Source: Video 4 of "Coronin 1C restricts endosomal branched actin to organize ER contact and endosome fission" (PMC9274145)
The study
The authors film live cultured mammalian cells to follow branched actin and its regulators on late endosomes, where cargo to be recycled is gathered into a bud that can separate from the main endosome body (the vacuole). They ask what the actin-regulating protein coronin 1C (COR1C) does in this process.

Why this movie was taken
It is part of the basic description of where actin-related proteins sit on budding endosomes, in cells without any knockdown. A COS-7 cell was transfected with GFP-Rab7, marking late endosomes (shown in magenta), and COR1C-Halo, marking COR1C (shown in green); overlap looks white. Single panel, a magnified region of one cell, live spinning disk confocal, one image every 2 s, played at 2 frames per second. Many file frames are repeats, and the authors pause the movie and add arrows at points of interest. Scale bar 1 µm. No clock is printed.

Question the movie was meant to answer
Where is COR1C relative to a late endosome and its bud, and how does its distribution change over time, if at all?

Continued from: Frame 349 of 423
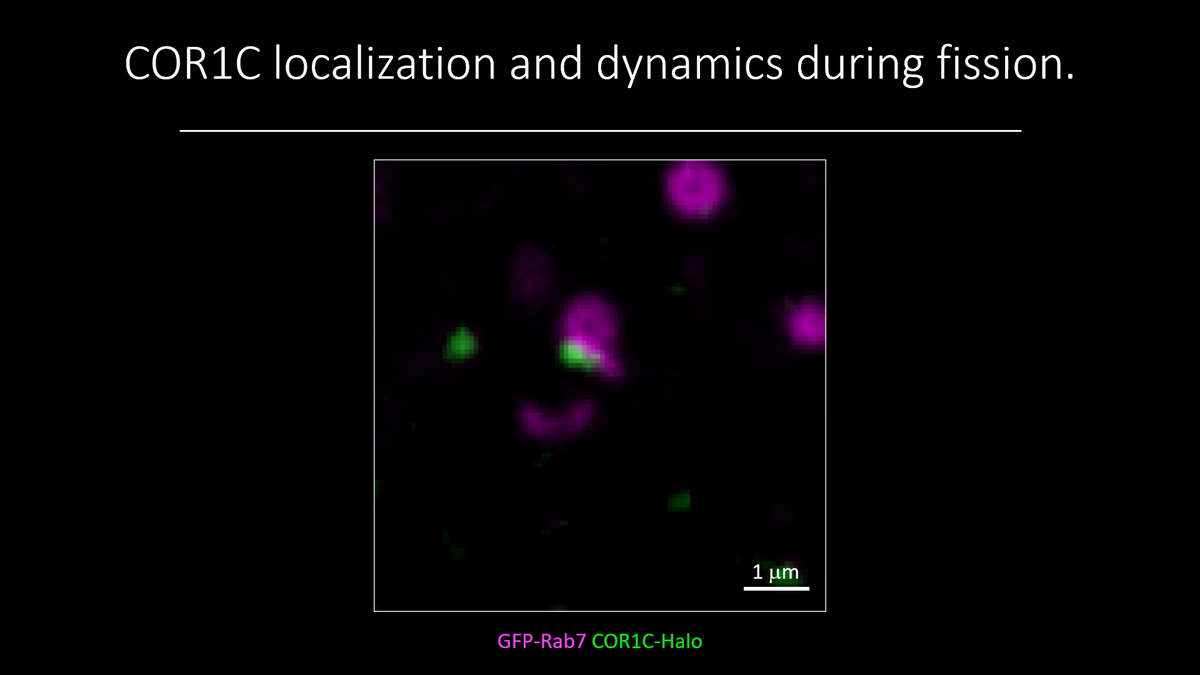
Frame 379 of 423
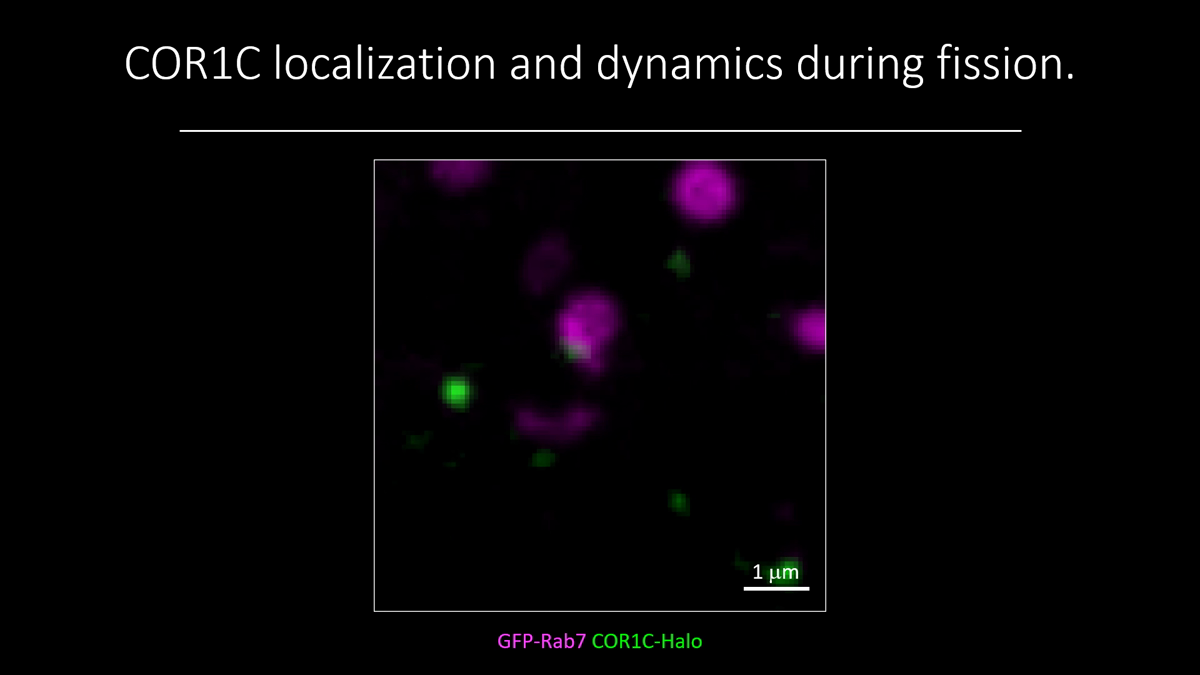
The late endosome is losing COR1C from its vacuole now that the bud appears to be cut off. Over two successive images, about 4 s, the bright patch first thins into a faint strip along the base of the shoulder, then shrinks to a small, dim spot with about a quarter of its earlier signal. The first drop is hard to interpret, because nearly every COR1C spot in view fades in the same image while Rab7 does not, as a brief dip in COR1C detection would cause. In the second image a COR1C spot away from Rab7 membrane is strong again but the vacuole's patch dims further, so a real local loss is likely. The actin patch is probably disassembling once its work at the neck is done, but this patch has dimmed and recovered before, and it may have tilted out of plane.

The vacuole's shoulder becomes shorter and blunter, as a stump relaxing into the vacuole would, which favours fission over a stretched tether. The bud opens into a shallower curve and stays close by, with no Rab7 bridge. A weak COR1C spot lies just beyond it without overlapping, so COR1C still has not joined the bud.

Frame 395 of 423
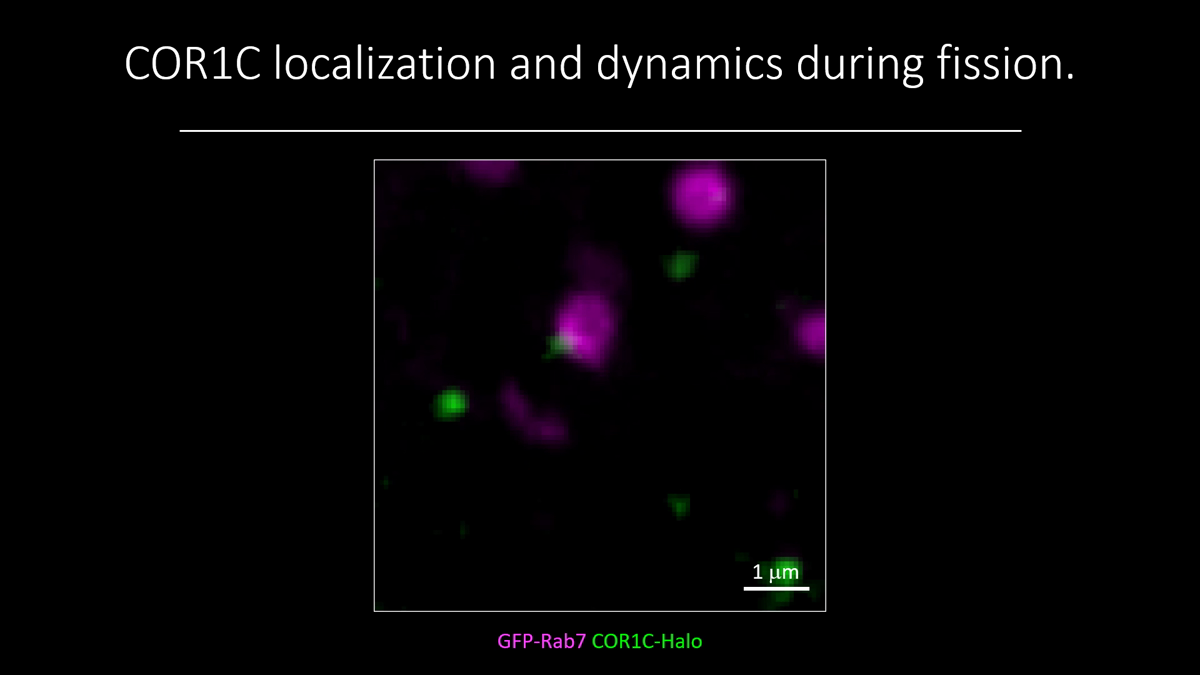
The late endosome's bud now moves independently of its vacuole, the strongest sign so far that fission has happened. In what is probably a single 2 s step, the bud shifts about 0.4 µm and turns through roughly 40°, while the vacuole barely moves. The bud end that faced the vacuole's shoulder swings away, widening that gap from about 0.5 to 0.9 µm with no Rab7 bridge. A tether could hardly allow this without tugging the vacuole, though a slack, undetectably thin one remains possible. Diffusion or a brief motor pull could move a freed bud this far.

The vacuole keeps a small COR1C patch, slightly brighter than in the previous image but still only about a third of its level before the recent decline, so the loss is partial and has not reversed. The patch sits farther from the shoulder with a short tail into the cytoplasm, as remaining actin or rotation of the vacuole might place it. The shoulder blends further into the vacuole, consistent with a relaxing stump. The bud remains free of detectable COR1C, and the weak spot beyond it has gone, so their proximity was probably chance.

A dim Rab7 compartment that lay just off the vacuole now overlaps the end opposite the bud, either meeting it or passing at another depth.

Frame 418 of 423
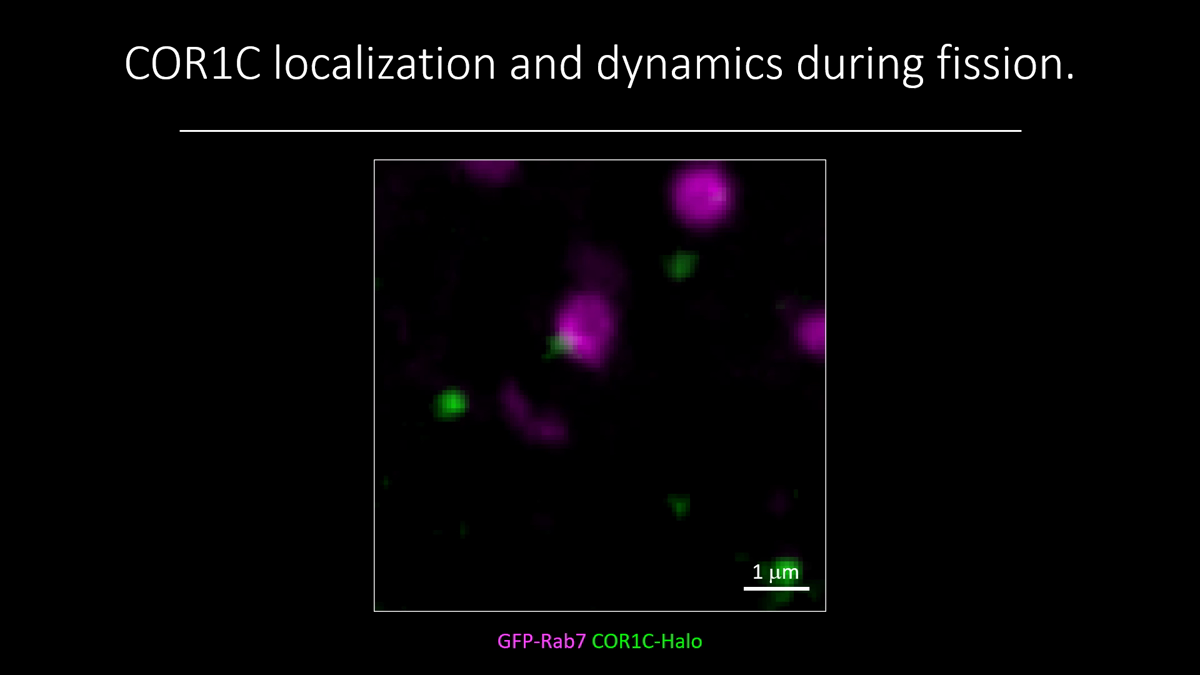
The late endosome shows no change here: vacuole, bud and every COR1C spot match the previous frame in position and shape, so this is the same image held on screen. It therefore adds no evidence that the bud stays put or that the remaining COR1C patch is stable.

The movie ends with the vacuole keeping a small COR1C patch on the side facing the bud. The bud lies roughly 0.9 µm from the vacuole's membrane, with no Rab7 bridge and no detectable COR1C. Across the sequence, COR1C stayed at the base of the bud, changed shape and brightness there, remained with the vacuole through the apparent fission, brightened for a few seconds afterwards, and then shrank. That fits COR1C acting on a remodelling actin patch at the neck, perhaps by controlling branch turnover. Whether it helps cut the bud cannot be read from its position; that needs COR1C depletion.

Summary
Late endosomes gather recyclable cargo into a bud while the vacuole keeps material bound for degradation. From other work, WASH and Arp2/3 build branched actin at the bud, and coronins regulate its turnover; coronin 1C recruits MICAL2, which speeds branched-network disassembly (PMC8193582). No clock is shown. The file holds 20 distinct images, so at 2 s each, and if none were skipped, the sequence spans 38 s.

At frame 1 a Rab7 tubule leaves the vacuole with COR1C at its base. Through frame 137 (18 s) the bud bends, shortens and swings while COR1C remains there, changing shape and finally dimming. By frame 201 (20 s) the Rab7 link has dropped sharply and COR1C forms a bar across the base. A Rab7 gap of about 0.3 µm is clear at frame 247 (22 s). COR1C brightens on the vacuole by frame 304 (26 s). The bud then stretches and bends into a U (frames 319–349, 28–32 s). COR1C shrinks by frame 379 (36 s), and the bud moves independently by frame 395 (38 s). A small COR1C patch remains on the vacuole at the end.

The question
COR1C sits at the base of the bud, on or beside the neck, without detectable spread along the bud. It holds that position from frame 1 through apparent fission, then stays with the vacuole (frames 247 and 349). Its distribution changes locally: compact patch, bar, compact spot, then a smaller patch (frames 1, 201, 349, 418). The movie answers the location clearly for this endosome, and the companion movies agree: ARP3 and actin also stay on the vacuole, whereas FAM21 of the WASH complex leaves with the bud. It answers the dynamics well but not completely. Fission most likely falls between frames 137 and 247 (18–22 s), but a fine tether could remain until frame 395. On the likely timing, COR1C outlasts the cut by more than 10 s before it declines. One event cannot show generality, and position does not show function.

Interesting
1. The vacuole keeps a Rab7 shoulder beside the COR1C patch after the gap opens (frames 247–349), then it blunts (frame 379). Fission may occur beyond the actin patch, leaving a stump. Moderate confidence. Test: super-resolution or correlative electron microscopy with an ER marker, since ER contacts promote endosomal tubule fission in other work (PMC5412567).

2. The apparently freed bud retains Rab7, bends and lingers nearby (frames 247–379), whereas buds in the companion ARP3 and actin movies travel off within a few images. Scission and departure may be separate steps, with motor engagement sometimes coming later. Moderate confidence that it lingers, low on why. Test: track cargo, motors and microtubules, and use photoactivated membrane or luminal markers to time the loss of continuity.

3. A dim Rab7 compartment appears near the vacuole by frame 334 and overlaps its side opposite the bud by frame 395. An earlier dim compartment (frame 247) drifted away to the field's edge, so it is probably a different one. This could be docking before fusion, or overlap in depth. Low confidence. Test: fast volumetric imaging with two-colour luminal content mixing.

